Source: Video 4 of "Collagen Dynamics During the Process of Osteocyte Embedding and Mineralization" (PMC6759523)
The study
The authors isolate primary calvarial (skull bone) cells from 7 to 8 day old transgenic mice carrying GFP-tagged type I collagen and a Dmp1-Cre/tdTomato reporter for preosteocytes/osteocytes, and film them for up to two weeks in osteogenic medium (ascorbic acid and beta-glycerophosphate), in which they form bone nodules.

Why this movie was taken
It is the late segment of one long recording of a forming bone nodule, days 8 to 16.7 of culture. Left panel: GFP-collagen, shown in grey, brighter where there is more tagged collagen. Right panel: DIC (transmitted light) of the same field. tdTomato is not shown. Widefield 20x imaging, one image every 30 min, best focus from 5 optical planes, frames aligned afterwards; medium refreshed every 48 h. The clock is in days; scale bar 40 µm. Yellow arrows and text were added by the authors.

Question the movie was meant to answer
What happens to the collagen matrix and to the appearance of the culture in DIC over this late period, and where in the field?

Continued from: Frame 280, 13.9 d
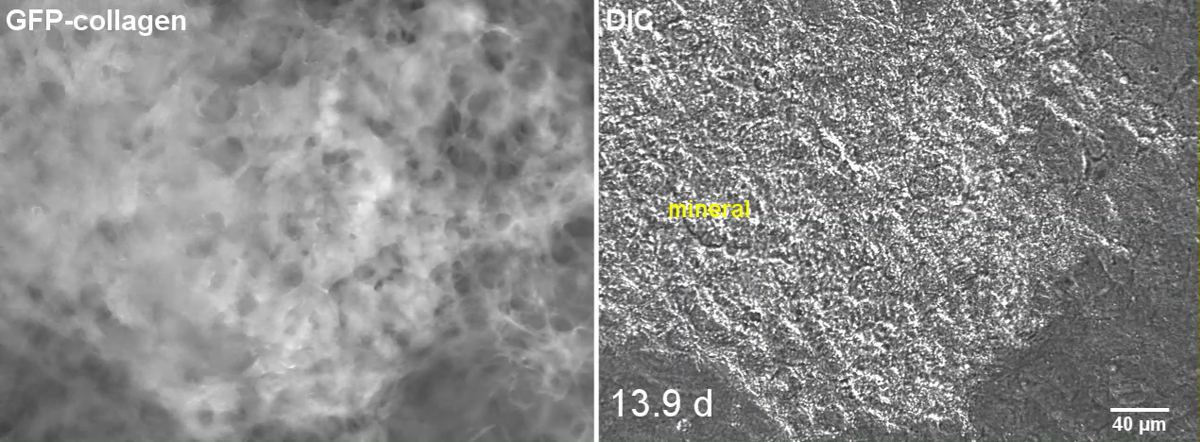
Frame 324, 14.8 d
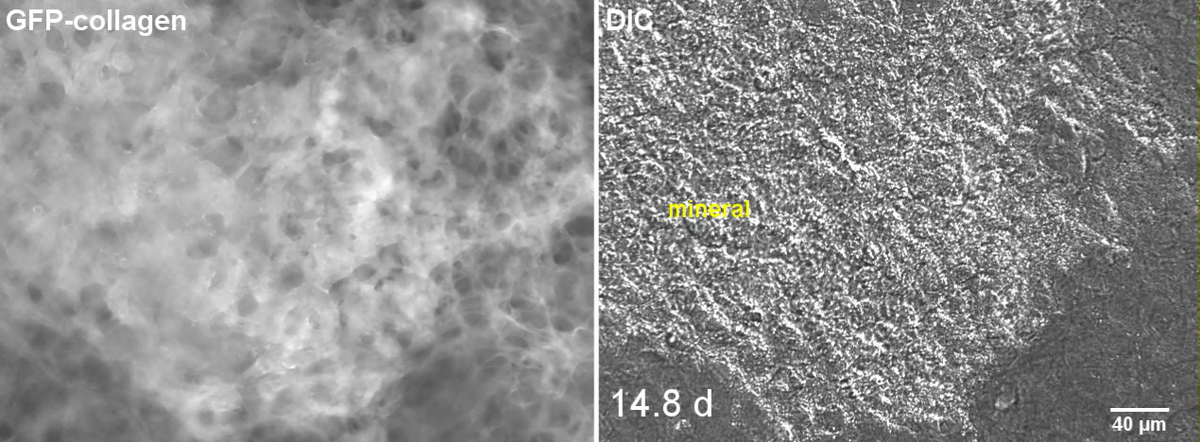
The nodule's mineral stands still for most of a day, while its collagen scaffold is held in place. The coarse field keeps the same edge, including the smooth notch beside the base of the linear ridge, and the flank beyond stays smooth although its fibre mesh persists and outlines cell-sized pockets. Mineral growth has thus been arrested since about 13.3 d, after the burst that followed the 12.9 d disturbance. Collagen in the flank is evidently not enough by itself; its fibrils may be immature, local phosphatase activity low, or phosphate in the ageing medium depleted. The movie cannot tell these apart.

GFP-collagen rises by about 6% up to 14.2 d, partly in one step near 14.1 d, and then stays level in the interior through 14.8 d, with no jump and no sharpening of pocket rims. The flank mesh brightens a little more, by about 8%, so some new collagen may be accumulating there. The pockets and strands keep their places. A rounded cell appears beside the lower nodule edge only in the last frame, probably loose surface material that has been disturbed or has drifted in.

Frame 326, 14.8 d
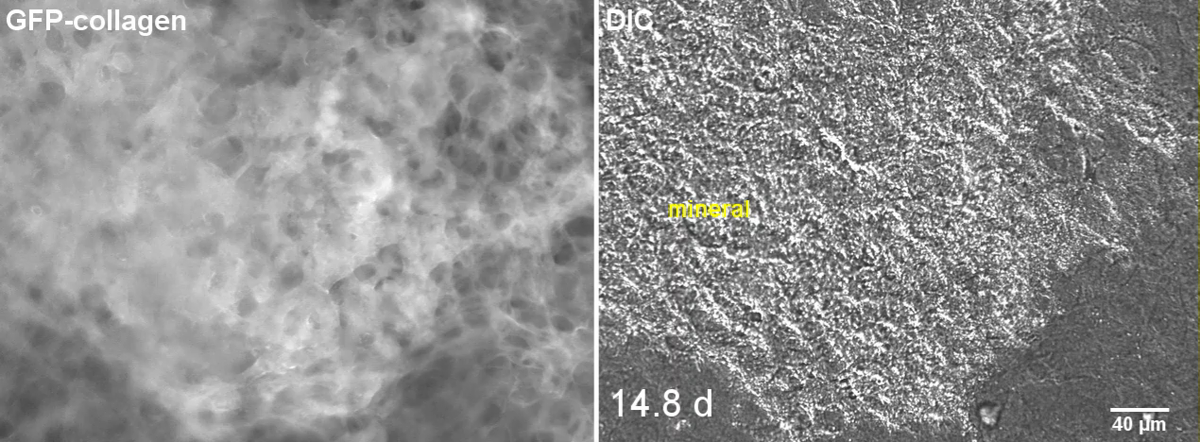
The nodule goes through another sudden disturbance, which leaves its scaffold unchanged. GFP-collagen brightens by about 3% in the first 30 min step, with slightly crisper walls, and falls by about 4% in the second, yet each cell-sized pocket and the short strand between one group of them stay in place. Neither deposition nor collagenase activity would act this fast or this evenly. The rise comes about 46 h after the jump at 12.9 d and resembles it, so it further favours medium renewal, acting through pH, temperature or focus.

Mineral texture in the upper flank, ahead of the old edge, begins to strengthen after a day and a half without growth, but the gain within an hour is too small to be sure of. The linear and curved ridges hold still, and the lower flank stays smooth beneath its fibre mesh. The loose surface material moves most: the rounded cell beside the nodule's lower edge becomes more refractile and shifts roughly 10 to 15 µm, and another small body appears over the flank. The cell could be migrating, or weakly attached and drifting; either way it is unlike mineral fixed in matrix.

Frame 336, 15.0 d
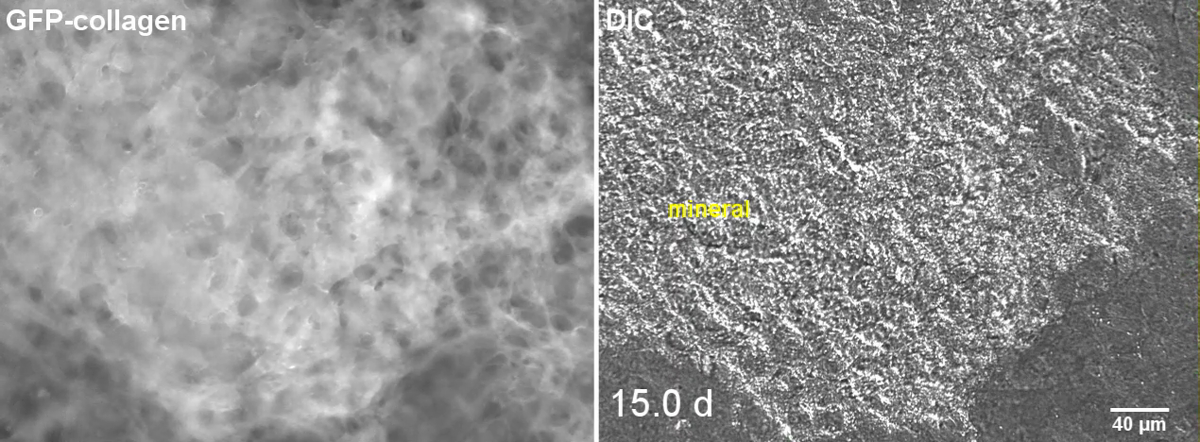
The nodule's mineral advances in a second burst. Within about five hours, fine grains spread through the collagen-bearing upper flank as far as the edge of the view and thicken around the outer end of the linear ridge, adding roughly 3,000 µm² after a day and a half of standstill. The interior keeps the same texture and the lower flank stays almost smooth, so focus is an unlikely cause. As at 12.9 d, growth follows directly on the sudden GFP change, which strengthens the guess that renewed medium restarts crystal growth. The new mineral enters matrix that is richer in collagen than the adjoining smooth flank, so fibrils set where it can go and the medium perhaps when.

The collagen scaffold does not visibly remodel. GFP-collagen recovers slightly and then stays level, pocket rims soften a little, and the fibres strung between pockets in the flank mesh keep their places.

The rounded cell beside the lower edge looks two-lobed for about an hour and a half, returns to one body, then is gone by 15.0 d. Division should have left two daughters, so a blebbing cell or two loosely touching bodies is more likely. A refractile body appears over the nodule around then and remains there, less bright; whether it is the same cell cannot be told.

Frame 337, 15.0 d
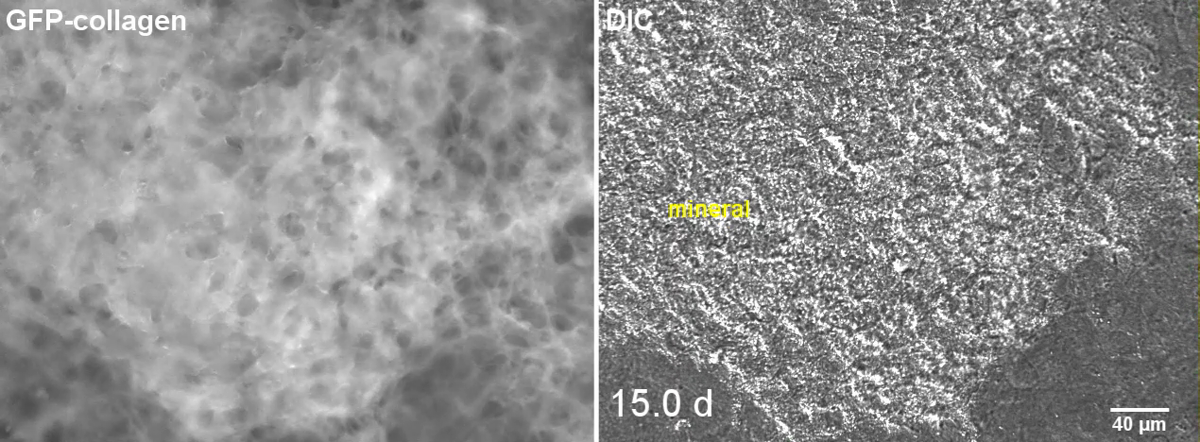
The mineralized nodule and its collagen scaffold do not visibly remodel over this short step. Cell-sized pockets stay in the same places, with the strands between neighbouring pockets intact, so the matrix is neither opened nor filled to a visible degree. Several pockets show altered inner shading, and a crescent-like line appears inside one of them, while other rims soften. At the same time, DIC grain becomes softer and blotchier across the whole mineral field. Together these changes are best explained by a slightly different optical plane through the same three-dimensional lacunae, rather than cells reshaping their walls or mineral dissolving.

One rounded pocket keeps a mottled interior, which could be a cell holding tagged procollagen or fibrils crossing above or below it; without tdTomato, this cannot be settled.

The newly mineralized upper flank and both ridges hold, and the lower flank remains smooth. The refractile body over the nodule's interior shifts slightly and looks brighter, and another lies beside the lower edge; both are probably loose cells or debris, since mineral would not move.

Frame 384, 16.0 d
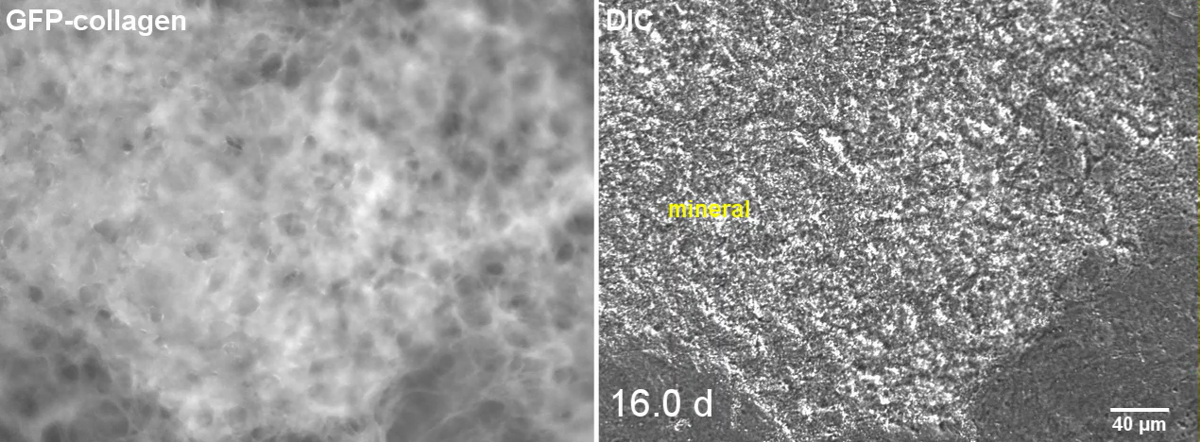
The nodule's mineral stands still again, after the burst that ended near 15.0 d. The coarse field keeps the same extent for almost a full day, including its edge beside the linear ridge, and the collagen-poor pocket still lacks coarse mineral. DIC texture becomes softer and blotchier across the nodule, so the notch by that ridge looks fuller, but this is better explained by focus than by growth. Growth that starts after each sudden disturbance and then stops within about half a day fits a supply that is used up, perhaps phosphate donor, though no measurement of the medium is shown.

The lower flank mesh stays smooth in DIC, so the collagen there is still not mineralized.

Inside the nodule, pockets keep their places but blur, and the mottling in one is not sustained, which favours changing focus over wall remodelling. GFP-collagen dips slightly to 15.5 d and then rises by about 6% by 15.8 d, over nodule and flank alike and with no abrupt jump, as might be expected between two-day medium renewals. The refractile body over the interior persists for about half a day and is gone by about 15.5 d, as is a rounded cell beside the lower edge, so neither was fixed mineral.

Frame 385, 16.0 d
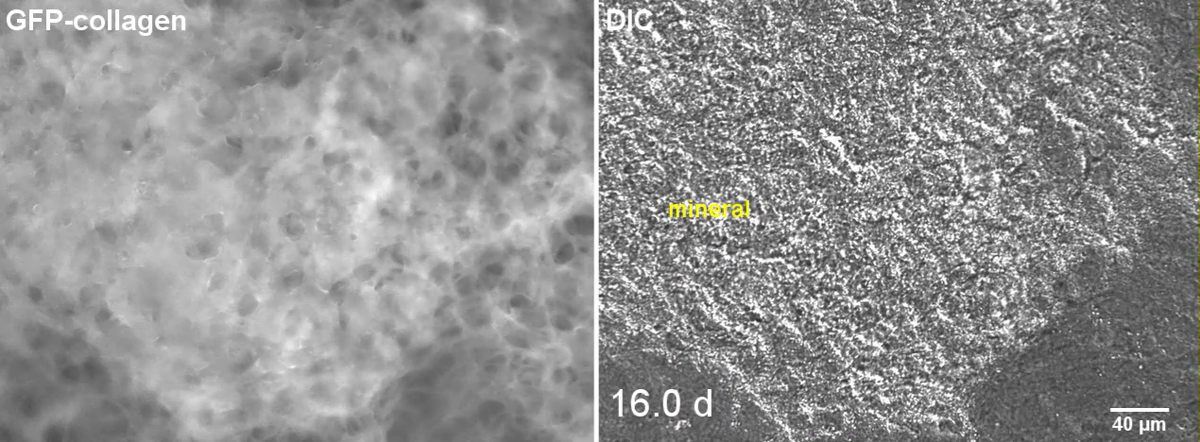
The mineralized nodule and its collagen scaffold do not visibly remodel over this short step. Cell-sized pockets on the nodule's flank side regain sharper rims while keeping their positions, so the blurring I noted up to 16.0 d was largely reversible and the embedded matrix had not filled those spaces. An elongated pocket that was barely visible before now stands out among its neighbours. It is more likely a lacuna at another depth coming into focus than collagen cleared within an hour or less. GFP-collagen dims by about 3% over nodule and flank alike, so focus can sharpen the rims without the signal rise seen at 12.9 and 14.8 d.

The mineral field loses its blotchiness and looks finer-grained throughout, keeping the same extent against the smooth lower flank. Grains in the notch beside the linear ridge are fainter, which confirms that the notch had only looked fuller through focus and that mineral growth is still paused.

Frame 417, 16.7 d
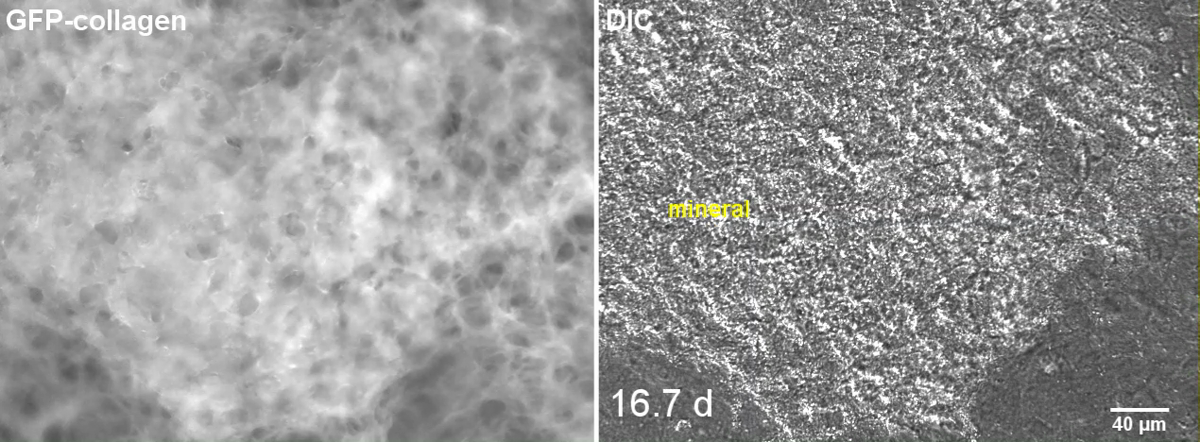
The nodule ends the movie as mineralized matrix around a largely preserved collagen scaffold, with no clear further advance of mineral over these hours. Coarse grains still stop at the smooth lower flank, and the linear and curved ridges persist. The collagen-bearing mesh there remains without visible mineral, so collagen is necessary at most, and matrix maturity, local phosphatase activity or phosphate supply probably sets the limit.

GFP-collagen brightens by about 8%, mostly between 16.2 and 16.5 d, and then levels off. This rise is gradual and includes the collagen-poor corner, unlike the sudden jumps at 12.9 and 14.8 d, and no jump follows before the end. Some new deposition, a slow change in the medium or drifting illumination could each explain it. Small rounded bodies appear over the flank in the last frames. The two-day rhythm would place a renewal about now, but the movie stops before a jump or a new burst of mineral could show it.

Cell-sized pockets and the strands between them keep their places, so any added collagen has not visibly filled the lacuna-like spaces. Whether the cells inside are living osteocytes cannot be told without tdTomato.

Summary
Osteoblast-lineage cells assemble type I collagen around themselves, and mineral then deposits in that matrix, probably using phosphate that alkaline phosphatase releases from beta-glycerophosphate. At 8.0 d the nodule is a network of cell-sized, lacuna-like pockets with no obvious mineral, beside a collagen-poor flank. Granular patches appear at 8.9 d, and separate foci are present by 10.0 d. They link from about 10.5 d and cover about half of the view by 11.0 d and two thirds by 11.7 d.

Cells in the flank build a branching collagen mesh from about 11.3 d. Mineral spreads outward ever more slowly to 12.8 d and then advances in two bursts, from 12.9 to about 13.3 d and from 14.8 to about 15.0 d, with near standstill between and after them. It finally covers about 85% of the view, including much of the upper flank. Pockets hold still over hours, but over eight days the interior becomes brighter and hazier, and many early pockets can no longer be followed.

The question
The movie answers this partly. It shows where and when the DIC texture changes: coarse, refractile grains start at foci over collagen-rich matrix (8.9 to 10.0 d), fill the nodule (11.0 to 11.7 d), and enter the upper flank mainly in the two bursts. At each stage, matrix that mineralizes carries more GFP-collagen than nearby matrix that stays smooth. Interior and collagen-poor texture barely change during the bursts, so focus does not explain them. Some lower flank mesh stays unmineralized for days, so collagen alone is not sufficient.

GFP-collagen rises overall, mostly gradually, and its pockets lose contrast. Whether they fill is unclear, because scatter, focus and out-of-focus light could blur them. DIC alone does not prove mineral chemistry, and osteocytes are not visible.

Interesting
Both late mineral bursts start with an abrupt GFP brightening, at 12.9 and 14.8 d. Similar jumps at 8.9 d, when the first grains appear, and 11.0 d make a rhythm of 46 to 50 h, close to the 48 h medium renewal. Renewed medium might restart crystal growth: in human stromal-cell cultures given beta-glycerophosphate, free phosphate swings with each medium change (PMC3688813), and acid conditions block mineralization by rat osteoblasts (PMC4549203). I am fairly sure of the bursts and their timing, less of the cause. The main growth from 9.9 d began between jumps, and so did mineral in another nodule of the study, near 9.5 d, so renewal is not required. Test: log and shift renewals, change phosphate donor and pH separately, and measure free phosphate.

The GFP jumps themselves reverse within hours while the scaffold holds still, so they probably reflect pH, temperature or focus rather than collagen turnover. Test: image a pH sensor and fixed fluorescent beads.

Flank collagen precedes mineral by roughly a day or more, unevenly. This could reflect osteoid maturation or local phosphatase supply. I am moderately sure of the lag, less of its cause. Test: live alizarin red or calcein with GFP-collagen, phosphatase staining, and a TNAP inhibitor added after the mesh forms.

Mineral starts at scattered foci, and grains outline a cell-sized oval at 11.0 d. Particular embedded cells, living or dying, might seed mineral. This is speculative. Test: confocal imaging of tdTomato, a death marker and a mineral dye, then ablation of single embedded cells.

